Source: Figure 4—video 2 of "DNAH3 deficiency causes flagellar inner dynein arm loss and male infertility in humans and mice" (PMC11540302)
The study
DNAH3 is a heavy chain of the inner dynein arms, motor complexes on the microtubule doublets of the sperm flagellum. The authors study DNAH3 variants found in infertile men and make Dnah3 knockout mice with CRISPR-Cas9 (a 1 bp insertion in exon 13, C57BL/6J embryos) to test what the protein does in sperm.

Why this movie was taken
It is part of the computer-assisted sperm analysis (CASA) of the mice. Sperm collected from the epididymis of Dnah3 knockout males were incubated in HTF medium at 37 °C for 10 min and recorded under a phase-contrast microscope. A companion movie, Video 1, shows wild-type sperm. This file is a single greyscale panel with no fluorescent marker. Three knockout mice were examined. No clock or scale bar is visible in the two frames seen, and the frame interval, duration and scale are not stated.

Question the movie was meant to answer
Do sperm from Dnah3 knockout mice move, and if so, how and how much?

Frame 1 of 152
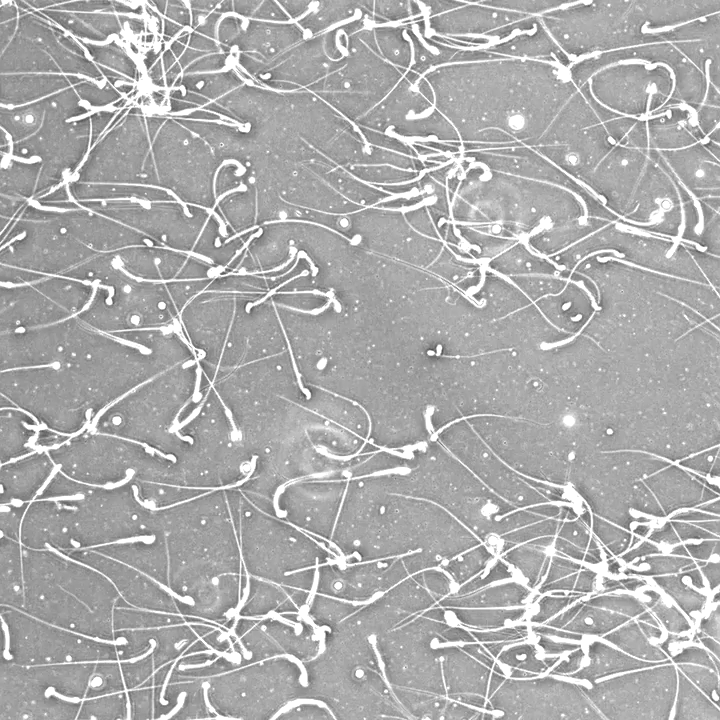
These are epididymal sperm from Dnah3 knockout mice, each a head joined to one long flagellum. The thicker stretch behind many heads is the midpiece, where mitochondria wrap the axoneme, and the thin remainder is the principal and end pieces. In a normal flagellum, dyneins anchored on the nine outer doublets use ATP to walk along neighbouring doublets. Linkages turn that sliding into bending, and motor activity that alternates between sides of the axoneme sends waves toward the tip. Outer arms mainly supply power and beat frequency, while inner arms, DNAH3's class, largely shape the bend. The movie asks how much beating and swimming remain without DNAH3.

At this moment the knockout males have clearly produced sperm with long tails, so flagella can be built without DNAH3, although phase contrast cannot show whether their inner arms or mitochondria are intact. Many flagella lie nearly straight or in one shallow arc; others fold sharply near the head or midpiece, and one forms a wide loop. Several groups are tangled or clumped, which could itself restrain movement. The straight tails probably hint at weak bending, but a beating flagellum can look straight for an instant, so one frame cannot establish whether these sperm move.

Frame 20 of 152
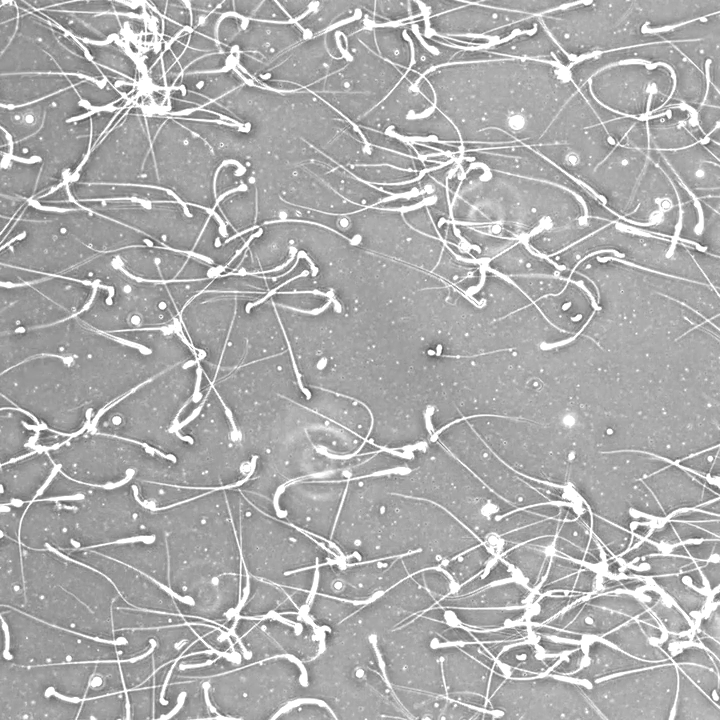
Nearly all of these knockout flagella generate no visible bending, but two sperm do bend. One near the edge of the field swings its head sideways by about two head lengths as its flagellum bows to one side. That bow moves from behind the head toward the tip, the flagellum straightens, and it then arches the other way. The reversal and the travelling bend mean that dyneins can still switch between sides of the axoneme and pass a wave along it, probably using outer arms and the remaining inner arms. The stroke advances the cell by only one or two head lengths. A second sperm, folded into a tight loop, swings its head in across its own tail and back out, going nowhere.

While these two reverse their bends, their neighbours hold the same straight, arced or folded shapes, so those straight tails were not beats caught at an instant. Tangling is not enough to explain the stillness, because well-separated sperm are motionless too, and a cell stuck by its head could still wave its tail. Failed axonemal bending is the likely cause, but some of these cells may be dead, which phase contrast cannot reveal.

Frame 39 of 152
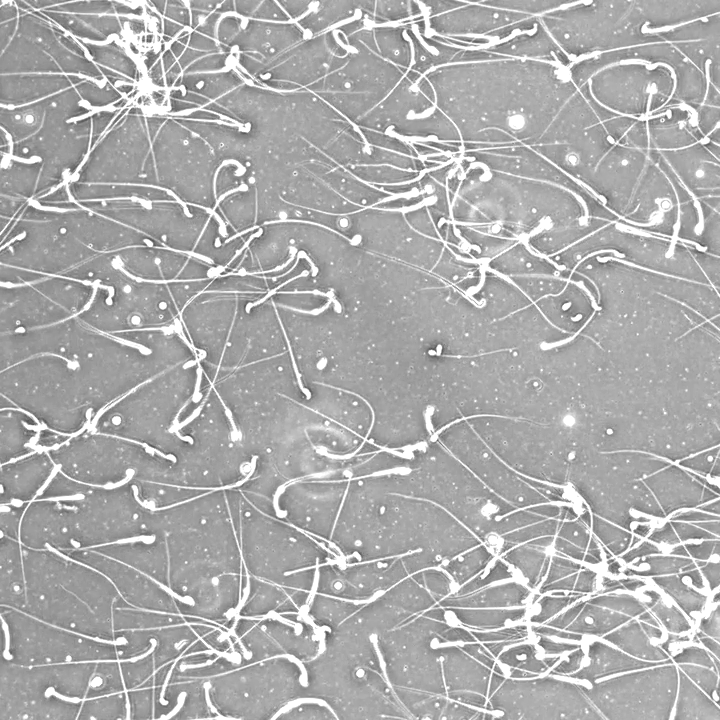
The sperm near the edge of the field has almost stopped bending, while the folded sperm keeps beating on the spot. Early in the interval the edge cell's head shifts by less than a head length and its flagellum curves slightly more behind the head. It then stays arched with no return stroke, so it bends intermittently. The folded cell completes another cycle, swinging its head in toward the loop and out again, and returns to its starting posture near the end of the interval.

A steady beat needs dyneins on one side of the axoneme to disengage as the opposite side takes over. Stalling in an arch would fit weak or poorly timed switching without DNAH3, but low ATP or sticking to the glass could do the same. The folded cell shows that some knockout axonemes can repeat the switch.

The other sperm keep their positions and their straight, arced or folded shapes. Because they do not drift either, many probably rest on or adhere to the glass, though that alone need not silence their tails.

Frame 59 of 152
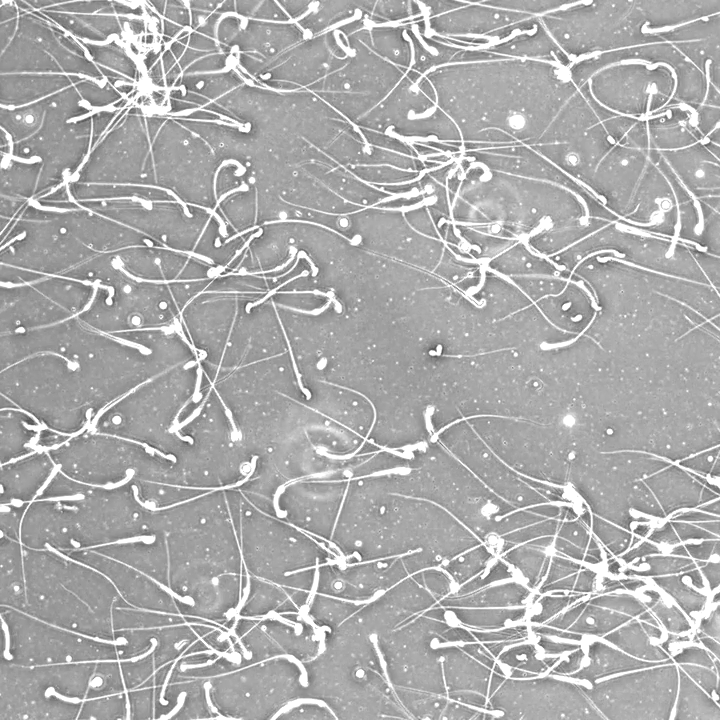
Most knockout sperm stay still, but the folded sperm keeps a slow, regular rhythm: its head moves in and out once more, at about the same pace as before, roughly one cycle every 17 or 18 frames. So steady a repeat in one place is hard to explain by drift or thermal jostling and probably reflects dynein-driven bending. The sperm near the edge of the field stays arched, with no return stroke. Its pause has now outlasted the previous interval, so it looks less like a hesitation between beats, although it could still restart.

The other flagella hold their shapes, and a held curve need not mean active force. Bends can be locked in when dyneins stay attached to the neighbouring doublets: in demembranated sea urchin sperm, sudden ATP loss freezes the wave in rigor. The arched cell could be in such a state, or simply held by the glass. The sharp folds near the head or midpiece more probably reflect structural bending set before recording. The rhythmic cell probably has usable ATP, but stillness alone cannot tell whether its neighbours have motors that fail to bend the tail, lack ATP, or are dead; viability staining or adding ATP to demembranated sperm would help.

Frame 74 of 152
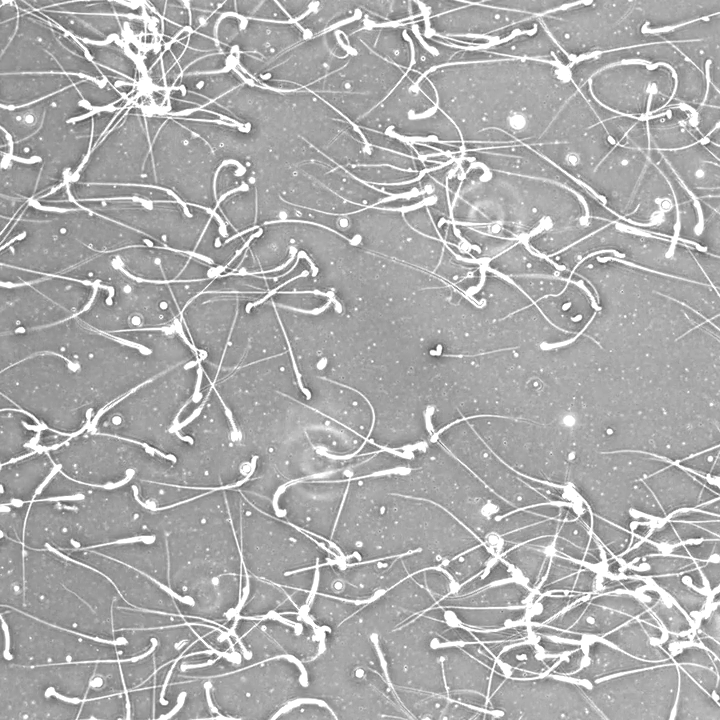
The folded sperm carries on its in-and-out beat, while the other knockout sperm produce no recognisable beat. Heads otherwise stay in place or nearly so, folds and arcs persist, and the sperm near the edge of the field remains arched without a return stroke. The contrast suggests differing motor activity or condition among cells of one genotype, with only a few axonemes able to cycle.

One other curved tail relaxes in a small, quick step lasting about two frames, but its head neither swings nor advances. Without a bend travelling along it, this could be elastic recoil after dyneins or a glass contact let go, or a feeble twitch; it is not propulsive beating. Active bending requires some doublets to slide while others resist, so opposed or weak dynein forces without DNAH3 could leave the axoneme near balance with little net curvature.

A few loose particles have meanwhile changed position, so the surrounding medium is still fluid and a set or frozen preparation does not explain the stillness. That does not tell us whether the still cells are alive or supplied with ATP, nor whether other dyneins are also missing from these axonemes.

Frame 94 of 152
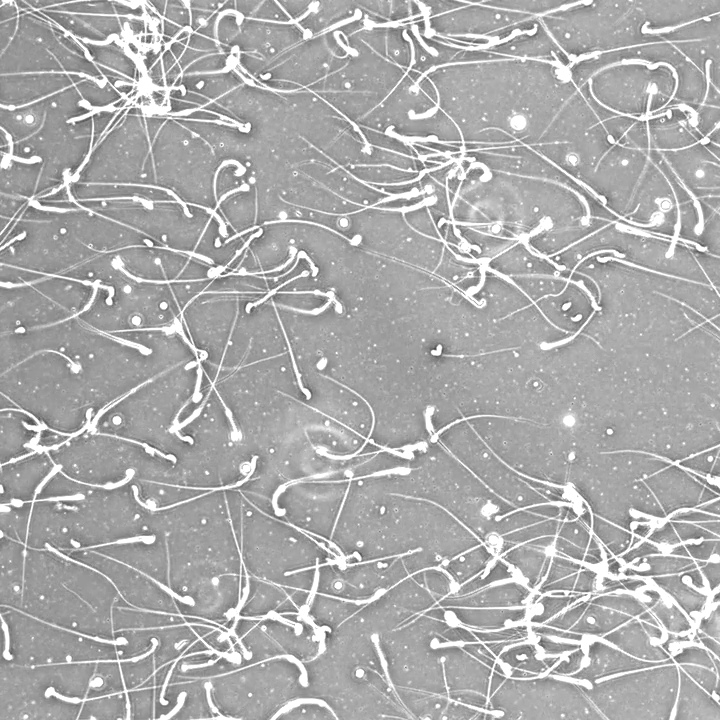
The folded sperm completes another slow beat, drawing its head in and then thrusting it back across its tail, while the rest of the field stays immotile. The arched cell near the edge deepens its curve slightly but makes no stroke. The tail that relaxed earlier straightens only a little further, and no other tail develops a recognisable travelling bend. Heads keep their places, or nearly so, within clumps and in open fluid.

The medium should favour movement. HTF supplies bicarbonate and calcium, which in mouse sperm stimulate soluble adenylyl cyclase; the resulting cAMP activates protein kinase A and speeds flagellar beating. If the still cells are alive and sense those signals, the block probably lies downstream, in axonemal motors that cannot turn activation into coordinated doublet sliding. The folded cell's rhythm and the edge cell's earlier reversals show that at least two axonemes can respond, but not that their neighbours can. Low ATP or cell death remains possible for those neighbours, and the movie tests neither.

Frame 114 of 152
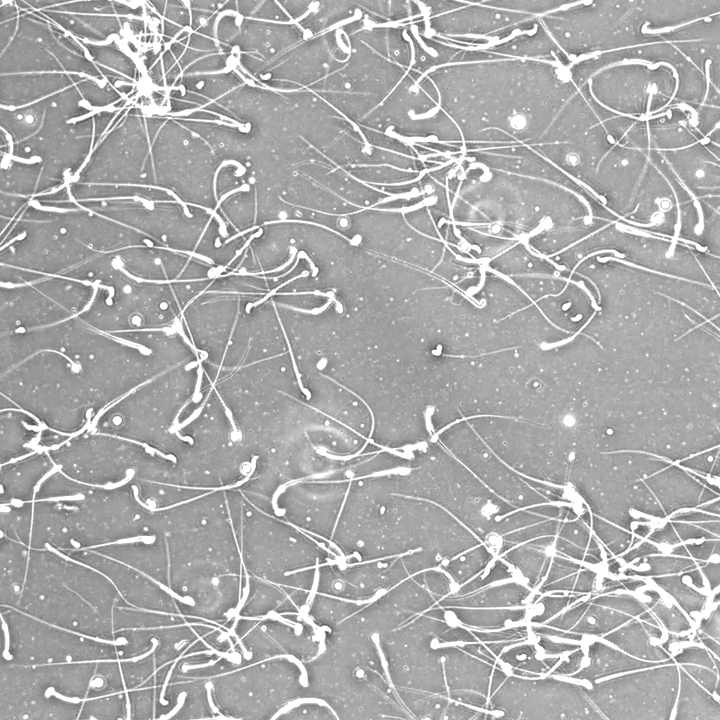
Most knockout sperm remain immotile, but the folded sperm repeats its beat: its head retreats into the loop and swings out again, while the loop itself stays put. The arched cell near the edge of the field has not restarted. The tail that relaxed earlier straightens abruptly within about one frame at the start of the interval, while its midpiece bends. Curvature thus moves toward the head without a return stroke, so a sudden release or redistribution of stress fits better than a beat.

Such widespread stillness is more severe than losing one inner-arm motor might predict. In *Chlamydomonas*, losing a subset of inner-arm dyneins leaves cells swimming slowly with altered waveforms [PMC7444499], whereas certain combined losses cause paralysis. In a separate study, *Dnah3* knockout mouse sperm had lower motility, more axonemes with missing inner arms, and less DNAH2, DNAH6 and DNALI1 [PMC10834362]. Loss of partner dyneins could therefore leave too few motors here too. Long mouse flagella, stiffened by outer dense fibres and a fibrous sheath, may also need more force to bend. This movie cannot separate these explanations.

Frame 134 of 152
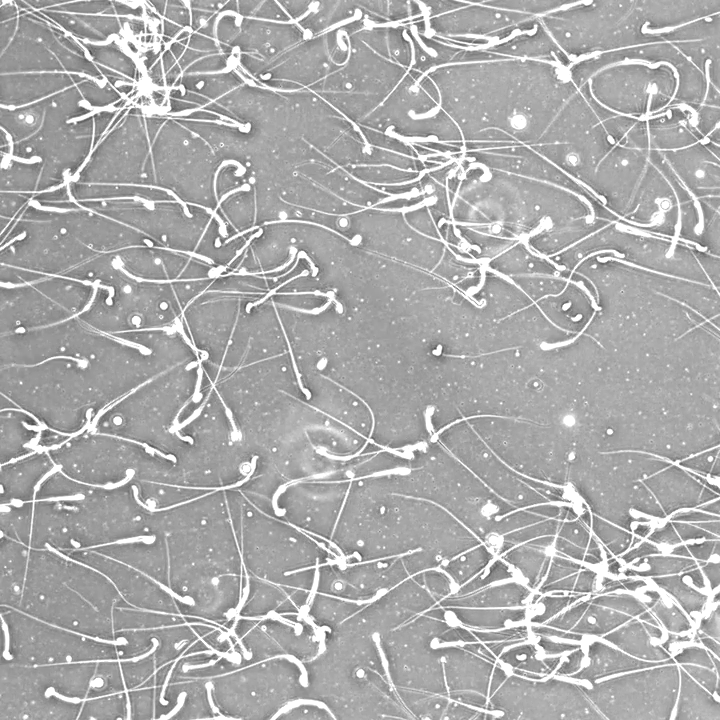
The sperm that had stalled near the edge of the field moves again. Its flagellum holds the old arch for most of the interval, then within about four frames the bend shifts toward the tip and an opposite bend appears behind it, giving a shallow S. Meanwhile the head swings sideways and advances by about a head length. The arch was therefore a long stall, and neither permanent rigor nor firm sticking to the glass explains it.

A long hold followed by a quick release suggests that the force balance holding the bend gave way, probably as attached dyneins let go or the opposing set engaged. Flattening alone could be elastic recoil, but the new opposite curve favours active sliding. The cell therefore probably has usable ATP, and its difficulty lies more in switching bends on time.

The folded sperm keeps its slow rhythm in the same place, so the two active cells differ: one cycles steadily without travelling, the other pauses between bursts. Most neighbours stay still, so a shared flow did not move the edge cell, and their viability remains untested.

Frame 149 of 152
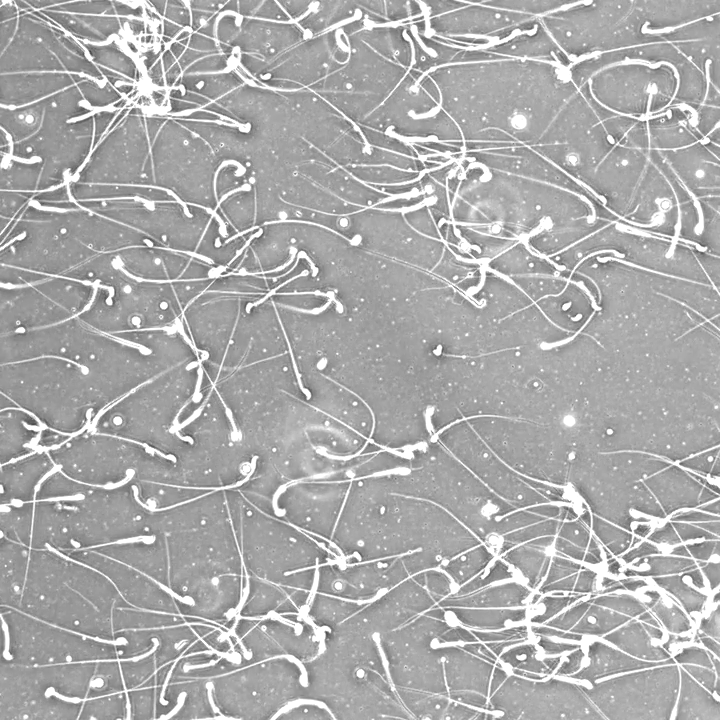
The knockout sperm near the edge of the field keeps bending for about two-thirds of this interval before it stops again. Two successive opposite bends run along its flagellum toward the tip while the part nearer the head stays arched to one side, and the head shifts only slightly. The flagellum then settles into a shallower arch and holds it. This is a short burst of beating, not one return stroke.

Bends that travel and repeat are hard to explain by elastic recoil alone. Dyneins in the outer part of this tail probably still alternate between sides, while the persistently curved part near the head suggests a standing bias in dynein force or a stiffer region. Low-amplitude waves behind a fixed arch would give little thrust, which fits the small advance.

The folded sperm swings its head out and begins drawing it back, still in place. The other sperm produce no recognisable beat, so the answer for this field is close to complete immotility. Attributing that to DNAH3 loss rests on the wild-type comparison and on viability tests, not on this recording alone.

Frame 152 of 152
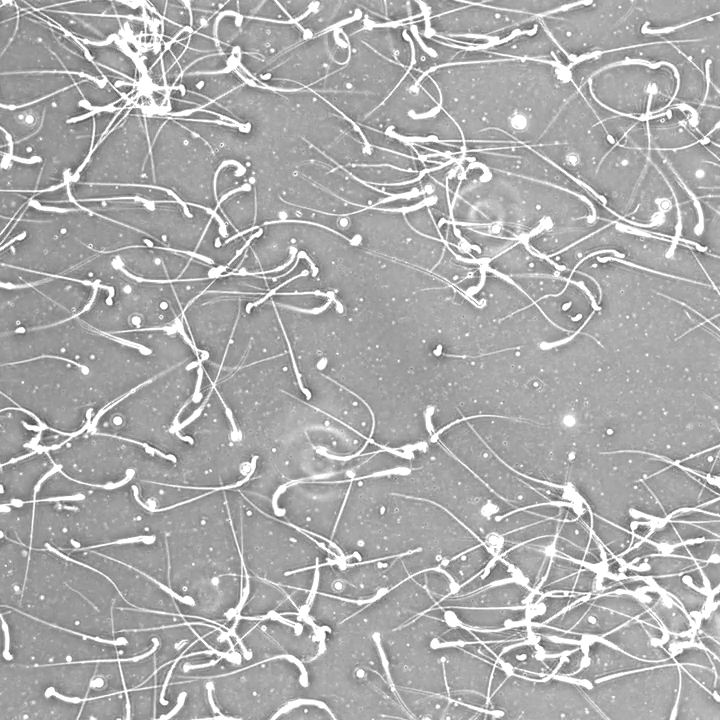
The knockout sperm near the edge of the field keeps its shallow arch in these last frames, while the folded sperm still shifts its head and loop slightly. Their neighbours make no visible stroke. So few frames could fall within one of the edge cell's long holds, so they do not show that it has stopped for good.

Across the movie, *Dnah3* knockout sperm with long tails almost entirely fail to beat, with two clear exceptions. One makes bursts of travelling bends separated by a long hold and gains only a few head lengths; the other beats slowly and regularly while folded, without progress. These cells show that bend reversal, and in one case bend travel, remain possible in some knockout axonemes, probably through remaining dyneins. They cannot reveal why the others are still: those may lack enough coordinated motor force to start a bend, or may be dead or short of ATP. Faulty switching remains a guess drawn from the pausing cell, and the rhythmic cell shows that it does not apply equally to every sperm.

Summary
A sperm swims when dyneins slide the axoneme's doublets, linkages convert sliding into bending, and alternation between sides sends waves down the flagellum. These *Dnah3* knockout sperm build long tails, but nearly all fail to bend them. From frame 1 to 152 (real time not stated), most keep their straight, arced or folded shapes, alone or in clumps, although a few heads shift by up to about a head length without a visible beat. Two sperm clearly bend. One near the edge of the field sends a bend toward its tip and reverses its curve by frame 20, holds an arch from about frame 25 to 130, makes a second burst of travelling bends until about frame 146, and stops in a shallower arch, a few head lengths forward. The other, folded into a tight loop, swings its head in and out throughout, about once every 17 or 18 frames, without progress. Remaining dyneins probably power both; why their neighbours are still remains unknown.

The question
The movie answers the descriptive question clearly for this field: knockout sperm almost entirely fail to swim. Frames 1, 39, 94, 134 and 152 show most flagella holding their shapes, including well-separated cells. One sperm beats in bursts and advances a few head lengths; another beats slowly on the spot. In the wild-type companion movie many sperm swim and change tail shape from frame to frame, so stillness is not usual for sperm prepared this way, though that field is denser. The answer to "how much" is rough, because frame interval and scale are unknown and this is one field from one of three mice. The cause is only partly answered: the wild-type contrast supports an effect of DNAH3 loss, and a separate *Dnah3* knockout study also found reduced motility, missing inner arms and less of several partner dyneins [PMC10834362], but this movie does not show that the still cells are alive.

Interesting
1. A folded sperm keeps a regular beat for about eight cycles while the edge cell pauses for about 100 frames (compare frames 31, 39, 84 and 92). Cells lacking the same motor thus differ in rhythm; variable loss of partner dyneins, differing ATP, or mechanical load from the fold could explain it. Rhythm: sure; cause: a guess. Imaging live beating and then staining the same cells for partner dyneins would test this.

2. One curved, non-beating tail straightens in two quick steps, near frames 65 and 95, the second while its midpiece bends. Attached dyneins or a contact with the glass may have suddenly let go. Stepwise straightening: sure; cause: a guess. Following tails while changing ATP in demembranated sperm, away from glass, would separate these ideas.

3. Several flagella fold sharply near the head or midpiece throughout. This could reflect weakness at the neck or annulus, a retained cytoplasmic droplet, or osmotic swelling on release from the epididymis. Folding: sure; cause and link to DNAH3: unsure. Counting folds by epididymal region in both genotypes, with septin staining, electron microscopy and osmolarity-matched media, would help.

